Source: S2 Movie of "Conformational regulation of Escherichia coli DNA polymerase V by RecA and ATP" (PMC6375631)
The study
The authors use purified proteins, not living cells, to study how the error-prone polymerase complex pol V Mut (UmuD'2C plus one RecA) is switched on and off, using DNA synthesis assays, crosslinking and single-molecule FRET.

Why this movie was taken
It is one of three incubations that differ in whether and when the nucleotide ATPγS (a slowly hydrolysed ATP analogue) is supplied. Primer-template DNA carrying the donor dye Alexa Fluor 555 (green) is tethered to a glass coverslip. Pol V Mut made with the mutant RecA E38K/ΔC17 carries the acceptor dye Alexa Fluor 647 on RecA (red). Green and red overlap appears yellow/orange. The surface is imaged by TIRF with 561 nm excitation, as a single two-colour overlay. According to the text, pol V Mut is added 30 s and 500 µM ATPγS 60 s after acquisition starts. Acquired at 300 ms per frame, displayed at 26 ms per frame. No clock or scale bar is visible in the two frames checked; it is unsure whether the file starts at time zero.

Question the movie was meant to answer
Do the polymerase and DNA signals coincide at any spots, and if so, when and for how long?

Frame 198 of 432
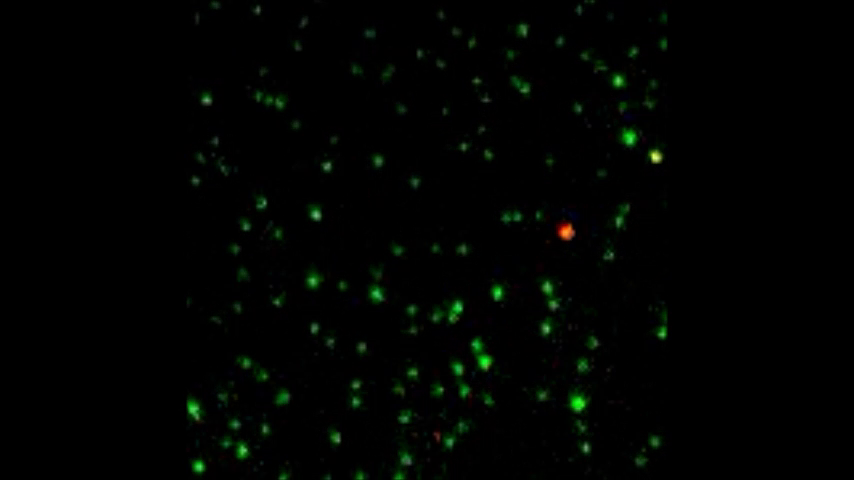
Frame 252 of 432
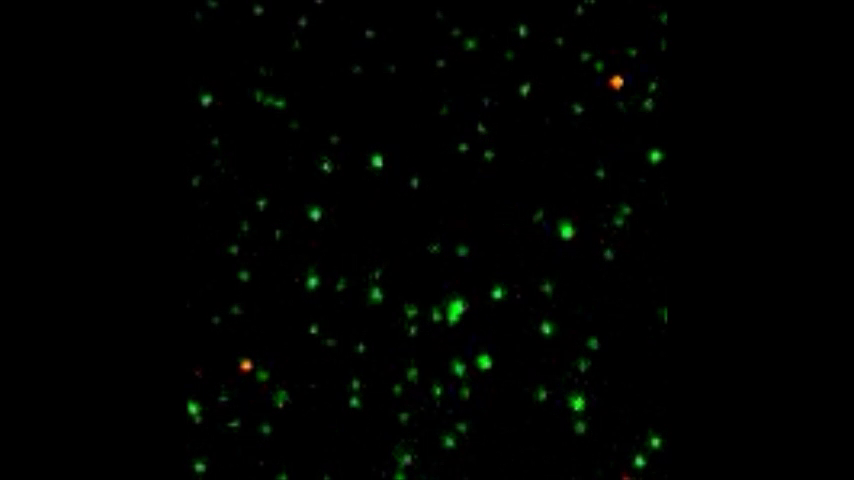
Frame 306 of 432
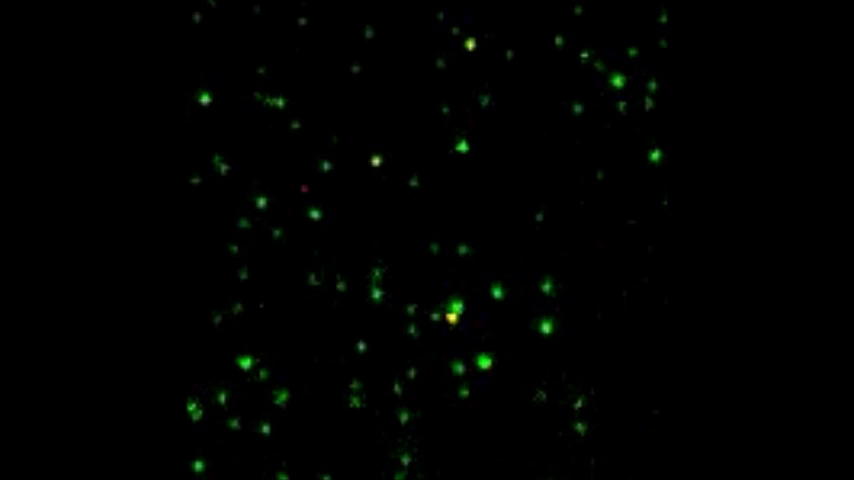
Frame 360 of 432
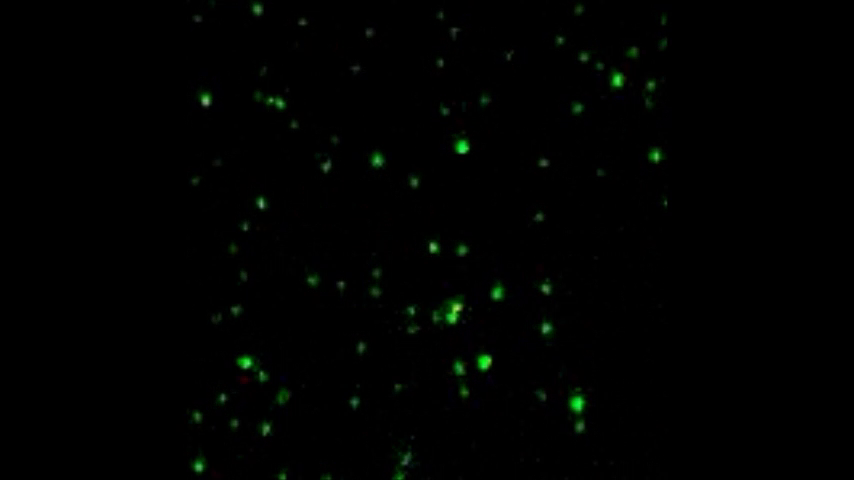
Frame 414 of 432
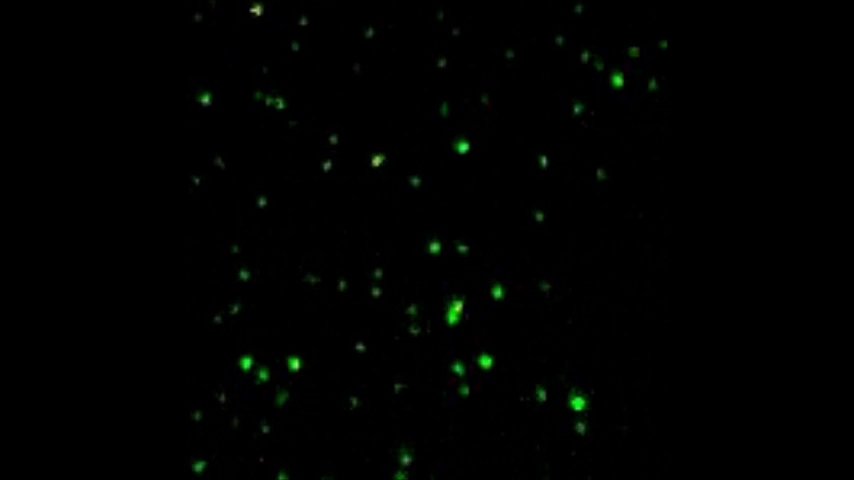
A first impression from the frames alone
Formerly engaged DNAs become bright, long-surviving donors, and make up most of the bright spots at the end. Seen: in the last frames almost every bright donor is a site that earlier carried acceptor, while most never-engaged DNA is dim or gone. The dim spot above the central cluster is orange at 321-333, then a bright donor from 345 to 432. The spot red at 271 is a bright donor from 306 on, and the upper-right spot from 284 on. Knowledge: protein near Cy3-like dyes can brighten them. Inference: the polymerase, perhaps UmuD'2C without its RecA, may remain on the primer end for tens of seconds after the RecA signal ends, so acceptor loss would mark RecA leaving, moving or bleaching, not release of the polymerase. Alternatives: several DNAs per spot, dye dark-state recovery, or bright survivors simply offering more chance to detect acceptor.

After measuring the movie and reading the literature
Bright DNA spots suggest polymerase outlasts its signal
When the red signal from the error-prone polymerase pol V goes out on a DNA molecule, the DNA's green dye is more often about twice as bright as before than back at its starting level, which suggests, without direct proof, that the protein is still there and that the published binding time of about 6 seconds is too short.

No movie here labels UmuC or excites the acceptor directly, so protein in the bright state is inferred, not seen.

Pol V Mut was scored as bound while an acceptor on its RecA took energy from a dye on the DNA. The first reader noticed that DNAs which had carried acceptor ended the movie as the bright donors.

The brightening is real. In S2, 9 of the 12 brightest late donors were engaged sites, and a lasting rise above 1.6x occurred in 8 of 16 engaged sites and 2 of 106 others. Half the engaged sites therefore do not pass, and the named spot below the cluster does not brighten. 'Long-surviving' fails: bleaching per second is similar after engagement and otherwise, and the bright state in S3 is not protected.

In S3, with pre-activated enzyme, 27 of 71 isolated DNAs enter a state about twice their naked brightness; without ATPγS 0 of 77 do. FRET gives way to it 25 times and to naked brightness 8 times; counting only the first exit per site, 15 and 6. All seven terminal losses from the bright state fall to dark without stopping at the naked level, and eleven returns land near the starting level. That is one dye made brighter, not a second DNA.

Protein-induced enhancement fits best; it is known for Alexa 555 and for polymerases. Why FRET is lost is open. Acceptor bleaching cannot be everything, because 18 of 35 bright episodes do not begin with FRET; unlabelled RecA, or RecA turned out of range, could supply these. UmuD'2C without RecA has no specific support, and the group reports RecA retained.

This matters because the paper equates FRET time with residence, 6.1 s with ATPγS. In S3 FRET lasts a mean 4.0 s, whereas episodes containing FRET take about 25 s per return to naked brightness (15-45 s), or 19 s in the strictest subset, whose median is only 9.6 s. The group's own anisotropy work, the nearest known result, found the enzyme on DNA for at least four minutes with ATPγS. A FRET-silent bound state would narrow that gap. Later work still uses the short times. The paper does not mention the enhancement in the passages read; Fig 7B and 7F show mild rises, Fig 7E none.

Limits: compressed overlays, one movie per condition, unknown labelled fraction, heavy censoring, and no ATPγS-only, RecA-only, ATP or wild-type movie. Labelled UmuC, alternating excitation, or a Cy3B donor would decide.

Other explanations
(a) UmuD'2C stays without its RecA: about 10%. Predicts bright after FRET. Not favoured: 13 bright→FRET returns occur, and the group reports RecA is retained (PMC4001326; source text). Not excluded: in the same sites bright→FRET (0.027/s) is close to baseline→FRET (0.020/s), so returns may be new enzyme. 
(b) RecA reoriented out of FRET range on a bound complex: about 20%; also explains bright episodes that start without FRET; fits the DNA-induced loss of UmuC-RecA crosslinks. Not separable from blinking here. 
(c) A second donor-labelled DNA arrives: about 5% as the general cause. Against: 7/7 single terminal drops past the baseline level in S3. It, or dark-donor recovery, may explain S2 site [364,115] (donor about 2→160). 
(d) ATPγS-bound free RecA or another protein on the template overhang rather than pol V Mut: about 10%. No RecA-only movie exists to test it. 
(e) Spontaneous donor photophysics or buffer change: below 5%; rises are site-by-site, linked to FRET and absent in S1, but no movie has ATPγS without enzyme. 
(f) Survivor bias: accounts for 'long-surviving', not for within-site rises. 
(g) AF647 converted to a green emitter: below 5%; bright episodes without prior red and single drops past baseline disagree. 
(h) Display scaling or drift: below 3%; S1, with a large corrected stage jump, shows none.

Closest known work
NEAREST: PMC4001326 (opened, passages): same enzyme by anisotropy; at least 4 min on DNA with ATPγS, about 19 s with ATP, RecA retained. Same conclusion of long occupancy; differs as an ensemble assay at high enzyme on other DNA. LEFT AS NEW: the single-molecule bright state following FRET in these movies, and that it implies the 2019 FRET residence times are too short. PMC5027553 (opened, passages): PIFE with FRET; T7 polymerase brightens donors, Alexa 555 included; not pol V, not used to correct residence times in the passages read. PMC10570931 (opened, passages): PIFE review incl. Klenow on Cy3-DNA; advises placing cyanine dyes so that PIFE is avoided. PMC8147279 (opened, passages): later work by the group uses the FRET residence times (1.9, 3.0, 5.6 s) to explain synthesis. PMC4786781, PMC5180085 (abstracts only): PIFE detects unlabelled protein on nucleic acid.

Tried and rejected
Plain 1.5x threshold in S2: rejected, 56/111 sites from common-mode noise. Automatic red-site calls in S1 (51/89): rejected, they follow whitish spots and red haze; only donor level is used from S1. Long survival: rejected by per-second bleaching. Bright→FRET against baseline→FRET rate as proof that the acceptor stays: indecisive within the same sites (0.027 and 0.020/s). The 28 s estimate includes bright episodes without FRET; restricted to FRET-containing episodes it is 25 s, and 19 s (median 9.6 s) in the strictest subset. Mean duration of FRET-containing episodes uncorrected for bleaching is only 13.5 s, median 6.9 s. Threshold and run-length sweep: bright exits 19-27 against 5-12 to baseline.

